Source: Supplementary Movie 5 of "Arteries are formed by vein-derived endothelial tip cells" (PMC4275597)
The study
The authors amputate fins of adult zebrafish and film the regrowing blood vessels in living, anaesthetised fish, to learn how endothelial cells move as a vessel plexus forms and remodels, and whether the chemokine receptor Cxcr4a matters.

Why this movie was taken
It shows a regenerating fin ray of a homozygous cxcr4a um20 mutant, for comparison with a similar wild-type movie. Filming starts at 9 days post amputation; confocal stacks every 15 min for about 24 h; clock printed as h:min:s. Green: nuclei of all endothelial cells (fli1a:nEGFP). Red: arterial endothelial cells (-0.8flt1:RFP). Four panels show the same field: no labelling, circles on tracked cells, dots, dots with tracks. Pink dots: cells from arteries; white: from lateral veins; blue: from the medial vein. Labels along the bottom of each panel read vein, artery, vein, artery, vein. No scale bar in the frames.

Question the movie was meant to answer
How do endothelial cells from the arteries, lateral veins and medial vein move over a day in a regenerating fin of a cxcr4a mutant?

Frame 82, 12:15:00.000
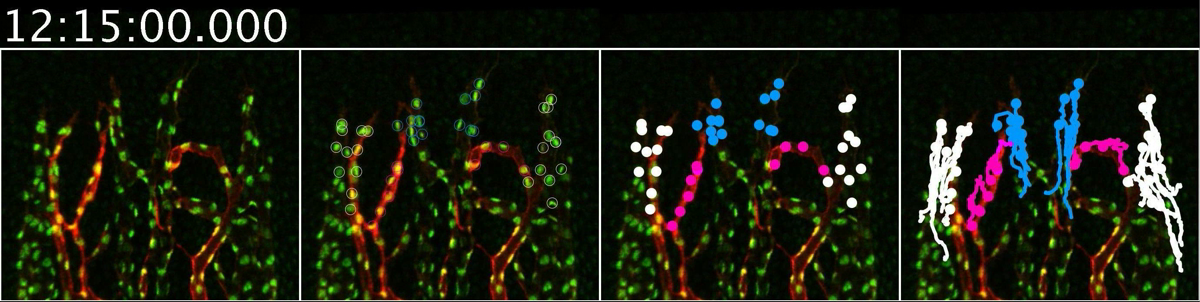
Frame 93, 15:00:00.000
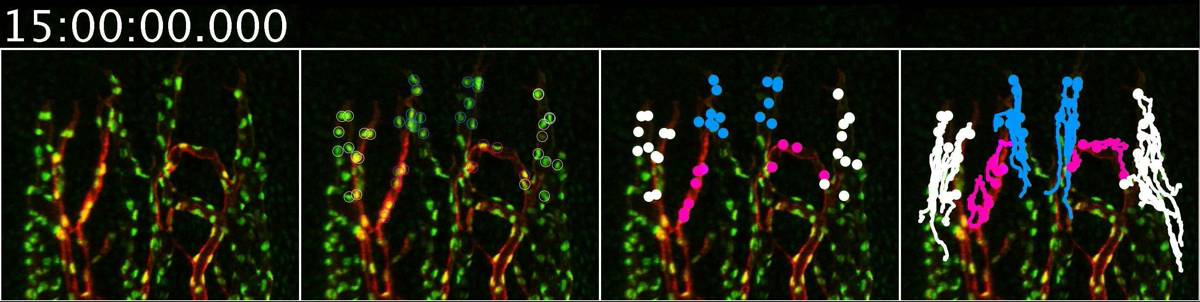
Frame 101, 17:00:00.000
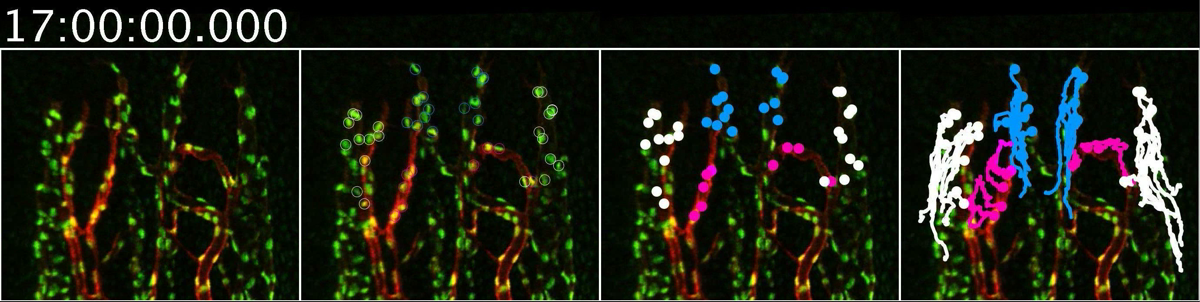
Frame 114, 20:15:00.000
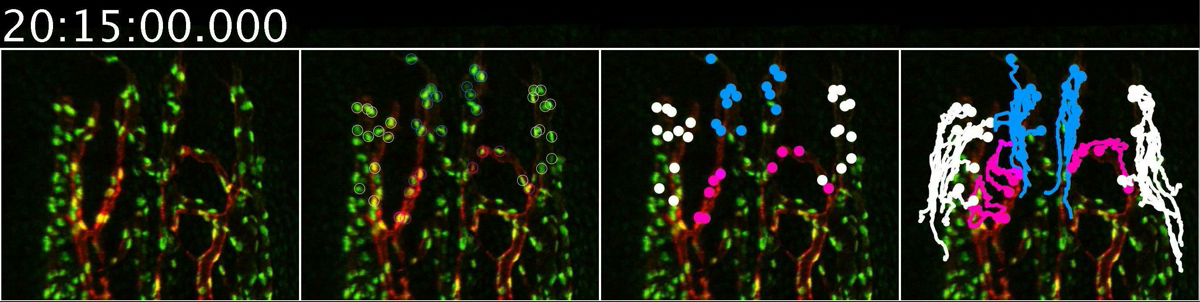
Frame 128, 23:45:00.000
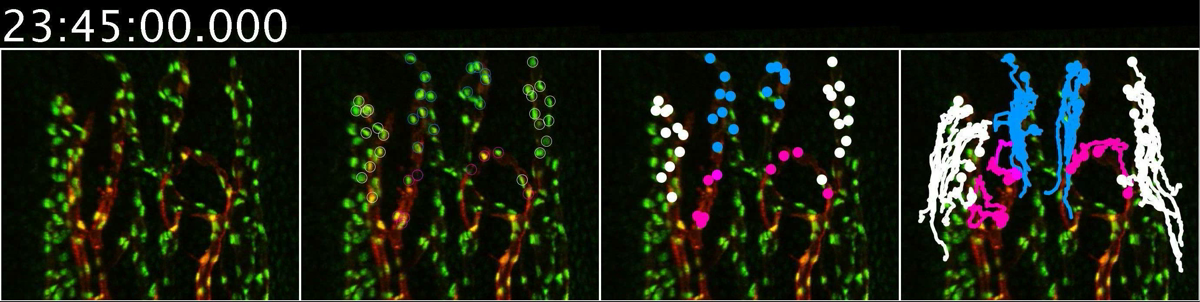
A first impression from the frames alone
A small late backward turn by at least one lateral-vein-assigned cell in the mutant. Seen: cells here drift toward the midline until about 20:15. One then hooks back, moving proximally by roughly one to one and a half marker widths by 23:45, while a cell lower on the same limb shows no matching proximal shift. Earlier notes described this side only as creeping. Inference: this could be a weak or delayed remnant of the backward turn seen in wild type, suggesting that loss of Cxcr4a reduces or delays turning rather than abolishing it. The companion recording disputes the origin of some cells on this limb, so this cell's identity matters.

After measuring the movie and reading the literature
Mutant vein-labelled cells sometimes turn back
In one regenerating fish fin lacking the guidance receptor Cxcr4a, 3 of 39 followed vein-labelled cell tracks, including the reported cell, reached a furthest point and then went 10 to 25 micrometres back along artery-like vessels, although the paper says such cells keep going forward.

In a regrowing wild-type fin ray, endothelial cells leave the veins, reach the front, turn toward the ray centre and move back to build the artery. The source paper says that without Cxcr4a they fail to turn. The first reader saw one vein-labelled mutant cell turn back late.

What cannot be tested comes first: there is one mutant fish, no lineage label and no view of flow, and filming ends soon after the turn. The cause is therefore open.

The movement is real. On the outer RFP-positive limb of the left ray the cell stays level until about 20:15, then goes 15 px (about 15 um) proximally by 23:45. Its bare nucleus is continuous in every frame. Nearby RFP landmarks shift by at most 2 px, with a control shift recovered, and most other lateral-vein cells move distally.

It is one of three. Over the whole movie, after drift correction, 3 of 39 vein-labelled track pieces retreat by 10 px or more: this cell, a second white cell on the same limb, and a medial-vein cell on the inner limb. In wild type it is 23 of 33, and the longest retreat is 86 px against 24. So in these two fish turning is rarer and shorter in the mutant, but not absent.

Three measurements limit this. Arterial-labelled cells in the mutant also retreat, 7 of 11, mostly earlier, so moving back is not a vein-cell property; yet in the late interval none of 9 does. In that same interval mutant and wild type hardly differ, 4 of 33 against 4 of 24, so 'delayed' is neither shown nor excluded. And no lateral-vein cell in the right ray turns then.

Origin is the weak point. The companion movie of the same fish calls other cells on this limb arterial, but labels the hook cell's predecessor lateral-vein; near frame 44 the two movies follow different nuclei, probably daughters. The nucleus is RFP-poor at the tip, yet its predecessor began beside an RFP-positive stub. Venous origin thus rests on position.

The best reading is that a few vein-labelled cells in this mutant fin still go backward along artery-like vessels. This may be a remnant of the normal turn, or entry into the RFP-positive vessels that the paper notes beside lateral veins in mutants. Fig. 5c plots the tracks but marks only forward arrows; Supplementary Figs 3 and 7 show no turning counts. More mutant fish, lineage labels and longer films would decide.

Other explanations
1. Drift or local vessel motion: about 3%. Against: landmarks within 2 px.
2. Track switch during the turn: about 3%. Against: continuous nucleus frames 112-128. The two white cells overlap at frames 81-96 and could be exchanged; both are white and RFP-poor.
3. Hook cell arterial from the start, ordinary arterial retreat: about 25%. For: predecessor beside an RFP+ stub; 7/11 arterial-labelled mutant cells retreat >=10 px at some time; Movie 4 recolours other white cells here as arterial. Against: predecessor yellow in Movie 4, RFP-poor at the tip; 0/9 arterial-labelled cells retreat in that window.
4. Entry into an ectopic artery beside the vein, driven by flow or neighbours, not a remnant of the centre-directed turn: about 45%, compatible with the main reading as to motion. For: RFP+ vessels beside lateral veins are described in mutants; venous endothelial cells move against flow in embryos. Untested.
5. Residual receptor function or another receptor: cannot tell.

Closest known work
PMC4275597 (source; opened): same movie; reports turning in wild type and its failure in the mutant. What is left as new: exceptions in the mutant (3/39 track pieces), not mentioned or counted there. PMC6294260 (passages opened): venous endothelial cells move upstream and displace arterial cells in embryonic trunk vessels; other vessel and stage, not a cxcr4a mutant in the passages read. PMC10867005 (fin vessel remodelling, Apela) and PMC8269928 (arterial fate review): opened by keyword; the passages returned describe no such tracking. PMC11855996, PMC12702683, PMC12462501: abstract openings only. No paper on residual turning in cxcr4a mutants appeared in seven searches.

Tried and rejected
Accumulated phase correlation: windows disagreed before frame 114; replaced by direct matching with a shift control. Raw arterial retreat in the mutant (median 29 px) is partly drift (16 px over the movie), but 7/11 still retreat >=10 px after correction, so arterial retreat is real and counts against vein specificity. A second late blue retreat (+12 px) is seen only in a track starting at frame 112, so not claimed. The lower limb cell was not used as a fixed reference: Movie 4 calls it arterial and it moved earlier. 'Delayed' was tested by the late-window comparison and not established.

